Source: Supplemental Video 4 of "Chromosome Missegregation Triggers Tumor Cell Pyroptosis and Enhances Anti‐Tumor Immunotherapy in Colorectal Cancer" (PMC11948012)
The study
The authors change the level of the transcription factor YY2 in colorectal cancer cells, and study mitosis, the fate of the cells and the response of immune cells to the tumours.

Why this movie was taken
It is part of the examination of cell fate under YY2 overexpression; a companion movie (Video 3) shows cells with the control vector. The cells are human colorectal cancer HCT116 cells transfected with a YY2 expression vector and selected with puromycin. Single panel: a greyscale transmitted-light image that looks like phase contrast, with red overlaid. The medium contains propidium iodide (20 µg/mL), a dye that enters cells whose plasma membrane is permeable and fluoresces when bound to nucleic acid; red is taken to be this dye, as no colour key is printed. The printed clock runs from 00:00 to 02:05, read as hours:minutes; this fits 26 frames at the stated 5 min interval. No scale bar is shown in the frames.

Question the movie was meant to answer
What happens over time to the shape of the cells and to their propidium iodide signal?

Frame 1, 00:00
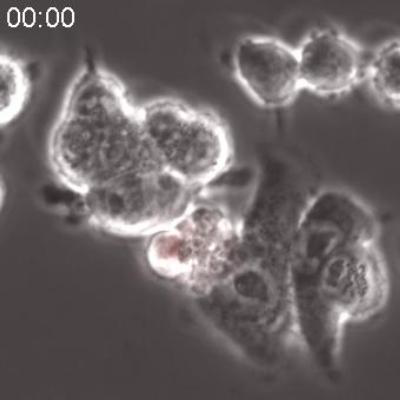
These HCT116 cells are colorectal epithelial cancer cells that normally adhere, spread and form islands, rounding up to divide. An intact plasma membrane holds ion gradients and volume steady and keeps propidium iodide out, so the dye reaches nucleic acids only once that barrier fails. With YY2 overexpressed, the movie tests whether cells die and in what order shape and permeability change. In other systems, apoptotic cells shrink and fragment while staying dye-tight until late, whereas lytic deaths such as pyroptosis or necroptosis swell the cell as the membrane opens.

At the start, one cell's barrier is already leaking: it is a knobbly, granular cluster of blebs or fragments with one smooth, phase-bright dome, and a faint propidium iodide signal lies inside that dome, probably on nuclear material. Faint dye could mean a small or recent leak, or little accessible nucleic acid. Its decline began before filming, so its route is unknown; late apoptosis with secondary permeabilisation is one possibility.

Its neighbours exclude the dye. A compact island of thick, phase-bright-edged cells adjoins it, and flat, well-spread cells beside it still show distinct, dark rounded structures that are probably nuclei or nucleoli; one carries a cluster of granules or vacuoles. The rounded pair nearby could be recent daughters or weakly attached cells; no chromosomes are resolved to decide. These dye-negative cells are the ones to follow.

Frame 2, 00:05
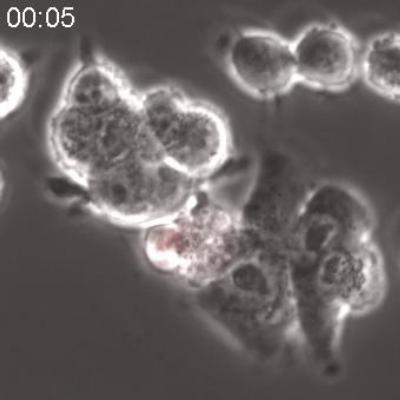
The living cells hold their barrier over these five minutes while their surfaces keep remodelling. No new cell takes up propidium iodide. In the leaky cell the signal stays faint and almost unchanged, inside the same smooth dome, so dye entry is slow at this stage or little nucleic acid is accessible.

In the island, the cell at the tip now forms a more distinct dome with dark spots inside, and the cell on the side facing the rounded pair bulges at its free edge. Cortical actomyosin pushing cytoplasm around could do this, but a small focus change could also reveal the spots, which may be nucleoli or vacuoles. Neither cell shows clear swelling or fragmentation, so this is not yet evidence of dying.

The rounded pair has become smoother and rounder while remaining in contact, probably through cortical tension or weaker adhesion. The flat cells keep their spread shape and nuclear outlines, so their attachment appears unchanged.

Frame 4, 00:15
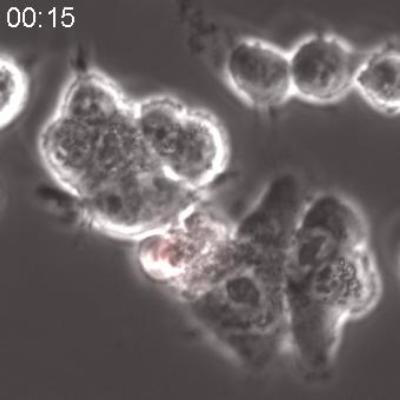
The dye-excluding cells are still actively remodelling their attachments, with no sign of a failing membrane. Between the flat cell and the island, a pale, fan-shaped zone with a concave bright edge persists from 00:05 to 00:15, although its dark lower border becomes less distinct at 00:15. It could be a thin sheet or the optical halo of a tensed, inward-curving edge; the flat cell keeps its nuclear outline and spread area, so it is not rounding up.

The rounded pair is more adhesive than its shape suggested: its outer cell draws out a point at 00:10, and by 00:15 a thin, dark, irregular sheet lies beside it, probably its lamella. The third rounded cell now points toward the pair and appears to touch it. The island's bulging cell keeps a thin, ruffled rim, which favours normal edge activity over death blebbing.

The leaky cell keeps its smooth dome at the same size, while propidium iodide inside rises by about a quarter over these ten minutes. The leak therefore continues before any swelling is visible. Its granular part looks flatter and less refractile, perhaps as debris settles or collapses.

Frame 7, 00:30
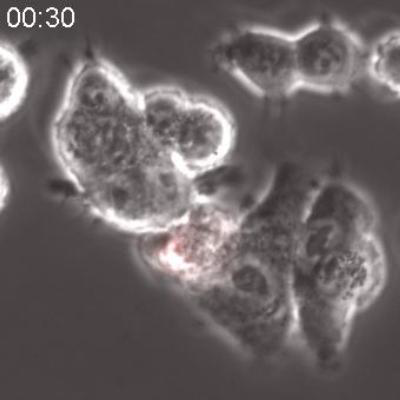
The dye-excluding cells are strengthening their grip on the substrate and on each other, the opposite of what detachment or lytic swelling would give. The rounded pair spreads gradually: the outer cell draws out into a wedge toward its lamella, the bright edge thins as both flatten, and by 00:30 a broad, straight junction replaces their narrow contact. Actin-driven protrusion and cadherin adhesion probably drive this; re-spreading daughters after division would look the same, but the division was not filmed. The third cell loses its contact by 00:25 and stays round, with a knobbly surface.

A thin, dark lamella also widens beside the island, facing the flat cell.

The leaky cell starts to swell on the side of its dome. At 00:20 the phase-bright dome darkens next to the island, and by 00:25–00:30 its thin outer margin has moved outward, leaving a clear space between margin and bright core. Water entering and diluting the contents, with a membrane no longer held by its cortex, would do this; a neighbour's lamella lying there is a less likely alternative. Propidium iodide rises by about a third over the same fifteen minutes, so dye and water are probably entering together. No other cell takes up dye.

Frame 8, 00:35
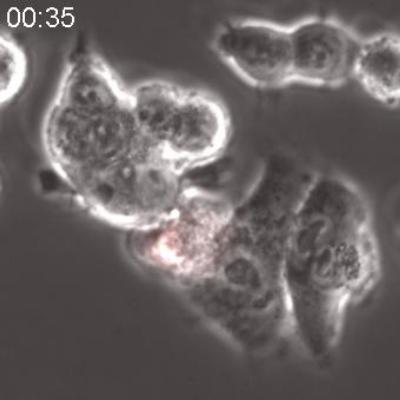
The dye-excluding cells keep reshaping their edges without losing their barrier. The island's tip cell tapers toward the dark, thin process that has anchored its apex since the start, and the base of that process broadens, probably by local actin-driven protrusion. Dark rounded spots stand out more in this island, and a small bright-centred body appears near its base. They could be nucleoli and a vacuole, but a focus change could explain them too, and no cell there clearly swells.

The pair keeps its broad junction. The third cell closes the gap and now appears to touch its neighbour again, even after allowing for the shift of the whole field. It stays round and knobbly, with no visible propidium iodide, so blebbing on an intact membrane is possible but not established.

The flat cell carrying granules narrows at its tail, consistent with local retraction.

Beside the island, a pale, smooth-edged arch appears over the leaky cell's debris. It could be a bleb of that cell or a neighbour's membrane lifting over it. On its opposite, outer side the clear margin advances a little further. Propidium iodide in the same cell rises by about a fifth in these five minutes, so more dye is getting in or more nucleic acid is becoming accessible.

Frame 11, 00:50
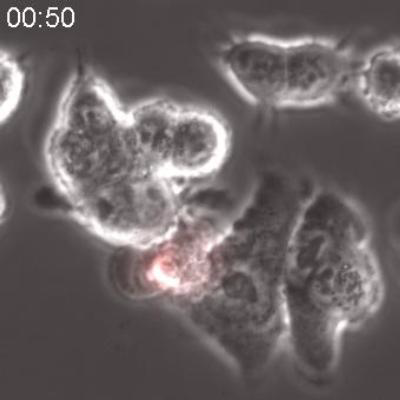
The leaky cell is now swelling and filling with dye together, while its neighbours go on gripping the substrate. The pale arch over its debris fades by 00:45. On the opposite, outer flank the thin margin keeps advancing into a smooth, rounded, nearly clear bulge by 00:50, and propidium iodide rises by about three quarters in the same fifteen minutes. A membrane that admits water and dye and balloons off its cortex would give both; in other cells such balloons accompany pyroptosis or secondary necrosis (PMC5216131). The dye is brightest in the body at the base of the bulge, probably the nucleus or what is left of it.

No other cell takes up visible dye. The pair flattens further, its junction becoming a fine straight line and its outer notch shallower, as maturing cell–cell adhesion would produce. Thin processes at its edges could be filopodia or retraction fibres, and a thin, spiky margin now lies between it and the still-round third cell.

The granule-bearing cell's tail broadens and regains a thin rim, so its earlier narrowing was reversible edge remodelling. The island's apical process thins, and its bright-centred body is no longer distinct, so neither indicates progressive death.

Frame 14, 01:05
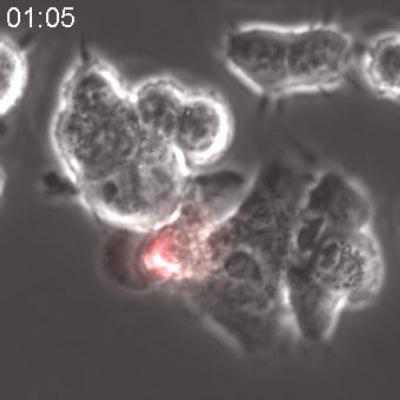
The dye-positive cell is going through its steepest dye uptake so far. Propidium iodide rises by about 70% in fifteen minutes and fills a broader body at the base of the bulge, probably nuclear material becoming fully accessible. The bulge keeps growing, its far edge lying about a fifth farther from the labelled body by 01:05. Its outline looks blurred there, probably from focus, so it has not collapsed. A faint haze of dye also covers the bulge, either leaked nucleic acid or out-of-focus glow. No new cell admits dye.

The dye-excluding island meanwhile pulls itself tighter. Its tip cell shortens from a taper into a dome, although the thin process at its apex stays anchored. The wide cleft beneath the bulging cell narrows to a slit by 01:00, and that bulge resolves into two rounded lobes, probably neighbouring cells. Boundaries inside the island also become clearer by 01:05, and a dark bar becomes visible in the basal cell beside its long-standing dark spot. Cortical tension and tightening cadherin contacts could reshape the outlines; there is no fragmentation or ballooning, so this does not look like dying.

Toward the flat cell, the island's dark lamella lengthens and now nearly bridges the gap. The granule-bearing cell's tail loses its thin rim and narrows again, as its adhesions probably release.

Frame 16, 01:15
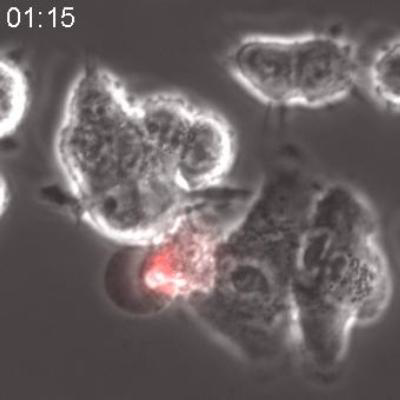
The dye-positive cell is now clearly ballooning. Its outer bulge, blurred at 01:05, becomes a sharply outlined, nearly circular, phase-dark balloon by 01:10, and its radius is about 5% larger at 01:15. A spreading lamella would not round up like this. Water entering a membrane whose cortex no longer restrains it probably inflates it, as in secondary necrosis or lytic death elsewhere; the original death route remains unknown. Propidium iodide rises by another fifth over these ten minutes and stays concentrated in the body at the balloon's base, with only a faint haze over the balloon, either leaked nucleic acid or out-of-focus glow.

The living neighbours still exclude the dye. The island's tip cell draws back out into a taper, so its doming was reversible, and the slit beside the outer lobe shortens as the lobes join the island more smoothly. The dark lamella narrows but now reaches the flat cell. The granule-bearing cell's tail advances again, with a dark patch ahead of it at 01:10 and a thin rim by 01:15, consistent with protrusion onto new adhesions.

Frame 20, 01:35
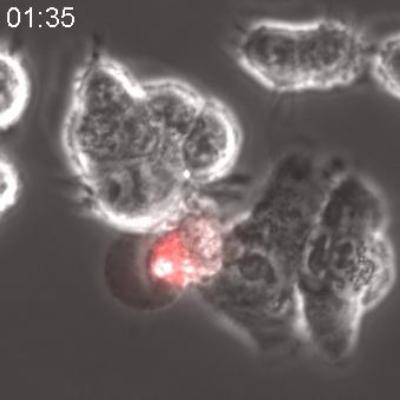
The dying cell's balloon is still inflating. Between 01:15 and 01:35 its radius grows by nearly a fifth, about a two-thirds gain in volume if it is a sphere, so water is still entering and membrane is still available to cover it. Propidium iodide rises by a further 18%, more slowly than before, as if accessible nucleic acid is nearing full labelling, though display saturation also hides some gain. The granular part rounds into a compact lump. No living neighbour visibly admits dye.

The island is drawing into a tighter unit, as cells with working adhesion and tension do. The slit beside its outer lobe closes to a bright point by 01:25. That lobe is then separated from its neighbour by a fine continuous line at 01:35, supporting the earlier idea of two cells; another boundary crosses the island's interior. Cadherin junctions drawn together by actomyosin probably explain this. The dark lamellae on both flanks split into narrow strands, consistent with retraction that leaves anchored fibres.

In the granule-bearing flat region, two rimmed, nucleus-like bodies that lay diagonally at the start come to lie side by side. They could be two nuclei turning in one cell, or two overlapping cells sliding.

The pair stays joined, but its side facing the third cell roughens into small protrusions, too little to call death blebbing.

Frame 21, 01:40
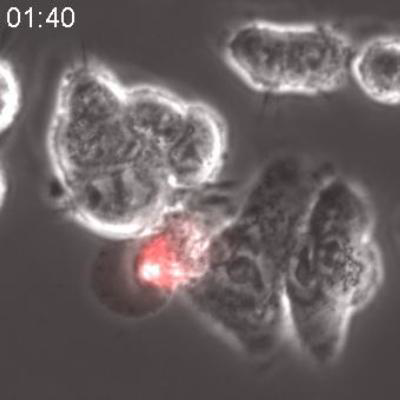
The living cells keep adjusting their contacts with their barrier intact, while the dying cell changes little over these five minutes. Its balloon is the same size as at 01:35 and propidium iodide rises by only about 1%, so inflation and labelling have both slowed; five minutes is too short to say that either has ended. The granular lump beside it loses its rounded outline, so its rounding at 01:35 was not lasting compaction.

In the island, the bright point beside the outer lobe widens into a small gap, and the fine line between that lobe and its neighbour becomes less distinct. The contact is being adjusted rather than permanently sealed, although focus could blur the line. The tip cell blunts again while its apical fibre thins, consistent with edge retraction from an anchored point. The dark strands toward the flat cell persist, and a small dark patch stands out on the opposite flank, possibly a local lamella. No living cell visibly fragments, balloons or admits dye.

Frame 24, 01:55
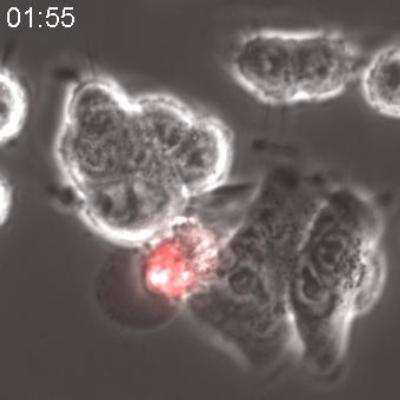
The living cells are probing the substrate with thin lamellae while their barrier holds. Dark, flat patches appear or lengthen around several of them: the island's small flank patch draws out into a process by 01:50, another lies beyond its tip cell at 01:55, and a dark band emerges ahead of the flat cell, where only faint arcs showed earlier. Actin-driven protrusion probably makes these sheets, though focus nearer the substrate would sharpen them all together. Between the island and the flat cell, the separate strands broaden into a wedge-shaped sheet, so that flank is now extending again.

The island's small gap shrinks by 01:45 and is only a bright point at 01:55, as the outer lobe joins its neighbour more smoothly. The tip cell narrows into a rounded dome. The pair's lower edge becomes more curved while its fibres stay anchored, suggesting mild contraction.

In the granule-bearing flat region, the two nucleus-like bodies complete their exchange of order by 01:45: the one that began nearer the cell's upper end now lies nearer its tail. Their rims stay intact, so this is repositioning rather than nuclear breakdown.

The dying cell's balloon still grows slowly, its radius rising by about 5%, and propidium iodide by a similar amount. The signal stays in the body at its base apart from the same faint haze.

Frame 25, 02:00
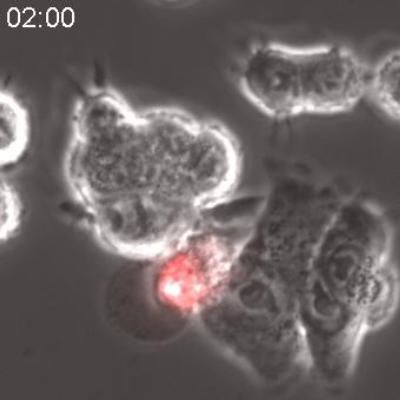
The dye-excluding cells are pulling against anchored points, which reshapes their edges without opening their membranes. The island's tip cell narrows again, and two short dark processes now radiate from its apex, where one dark patch lay beside it. The flank process stays anchored. Actin-driven protrusion with contraction behind it probably explains this, though the sharper granules in the flat cells suggest that focus has also moved.

The pair's upper edge turns concave between two corners bearing fine spikes, while its lower edge sharpens where fibres attach. Such inward-curving edges are typical of contractile cells held at discrete adhesions. Their shared junction stands out again as a fine line, so contact is maintained. The third cell still touches them and remains knobbly without visible dye.

The dark band ahead of the flat cell fades, so that advance was brief or partly a focus effect. The dying cell's balloon shows no size change that can be separated from the uncertainty of its outline, and propidium iodide in the body at its base is level.

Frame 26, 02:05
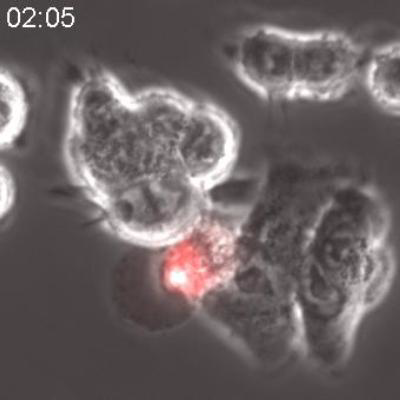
The island's cells are tightening their individual outlines while staying joined and dye-tight. The outer lobe rounds up, and a fine, bright line again separates it from its neighbour, which supports two cells whose contact is repeatedly adjusted by cortical tension. In the basal cell, the dark bar visible since about 01:00 persists in a paler area, beside a dark spot that has been there since 00:00. Two nucleoli in one nucleus would explain both without mitosis, and the lasting spot, if it is a nucleolus of the same nucleus, argues against a metaphase plate; without a DNA label neither can be established.

The tip cell's apical processes are less distinct, while thin strands still anchor the flank. The pair keeps its straight junction.

The dying cell's balloon is about a third wider than when it first became sharply round at 01:10, and propidium iodide stays with the body at its base, close to ten times its signal at 00:00. Over the whole movie, faint dye entry therefore came first, swelling became visible from about 00:20, and then balloon and dye grew together before both slowed. No other cell visibly admitted dye. The movie does not show the onset of death, and this field alone cannot assign a route or attribute it to YY2.

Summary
HCT116 cells hold their shape through cortical tension and adhesion, and an intact membrane keeps propidium iodide out. One cell, knobbly with a smooth phase-bright dome and faint dye at 00:00, was already leaking. Its dome darkened at 00:20 and its margin then moved outward, a clear bulge by 00:50 and a sharp balloon by 01:10. The balloon's radius grew by about a quarter from 01:10 to 01:35 and only 7% more by 02:05, so inflation slowed but was not clearly finished, probably as water gradients ran down. Total dye signal rose about tenfold: by three quarters up to 00:30, most steeply between 00:50 and 01:05, and close to a plateau from about 01:35. Display saturation makes the tenfold figure a minimum and exaggerates the plateau.

The neighbours excluded visible dye throughout. The rounded pair spread and built a straight junction by 00:30. The island repeatedly adjusted its contacts, while lamellae and anchored fibres extended and withdrew around it and the flat cells.

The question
One cell goes from a knobbly form with a faintly labelled dome (00:00) through swelling (from 00:20) to a large, clear balloon beside an intensely labelled body (01:10–02:05). Slight dye entry precedes visible swelling; after that, dye and volume rise together, as expected when a leaky membrane lets in both. This fits lytic death such as the pyroptosis named by the authors' caption. It also fits apoptosis followed by secondary necrosis, in which blebbing progresses to ballooning when DFNA5 (gasdermin E) is present in macrophages (PMC5216131); HCT116 cells form similar large bubbles when caspase-3 cleaves gasdermin E (PMC6389936). Nothing here reports a gasdermin or caspase. In the control-vector movie (Video 3), no cell takes up dye or balloons over the same 02:05, but one dying cell in one field against none in another cannot attribute the death to YY2. The onset was not filmed.

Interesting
1. The granule-bearing flat region contains two nucleus-like bodies that change places: diagonal at 00:00, side by side by about 01:25, and reversed in order by 01:45. This could be a binucleate cell after failed cytokinesis, with its nuclei rotating, or two overlapping cells sliding. I am fairly sure of the movement and unsure of its meaning. H2B-GFP with a membrane marker would decide.

2. The island's basal cell shows a dark bar from about 01:00 to the end, beside a dark spot present since 00:00. Two nucleoli or a fold are the simpler readings; a persistent metaphase plate with an unaligned chromosome is possible, but a nucleolus lasting throughout in the same nucleus would argue against it. Confidence is low. Live DNA imaging over several hours would test for mitotic delay.

3. The balloon slows sharply after 01:35 yet does not burst within the next 30 minutes, and dye stays mostly in the body at its base, with only a faint haze over the balloon. It may be an osmotically equilibrating membrane sac that has not ruptured; in macrophages, blocking NINJ1 preserves such ballooned pyroptotic cells (PMC9754625), so rupture can be separated from ballooning. Confidence is moderate. Dextrans of graded size, annexin V, LDH release, and caspase or gasdermin inhibitors could test its permeability and origin.

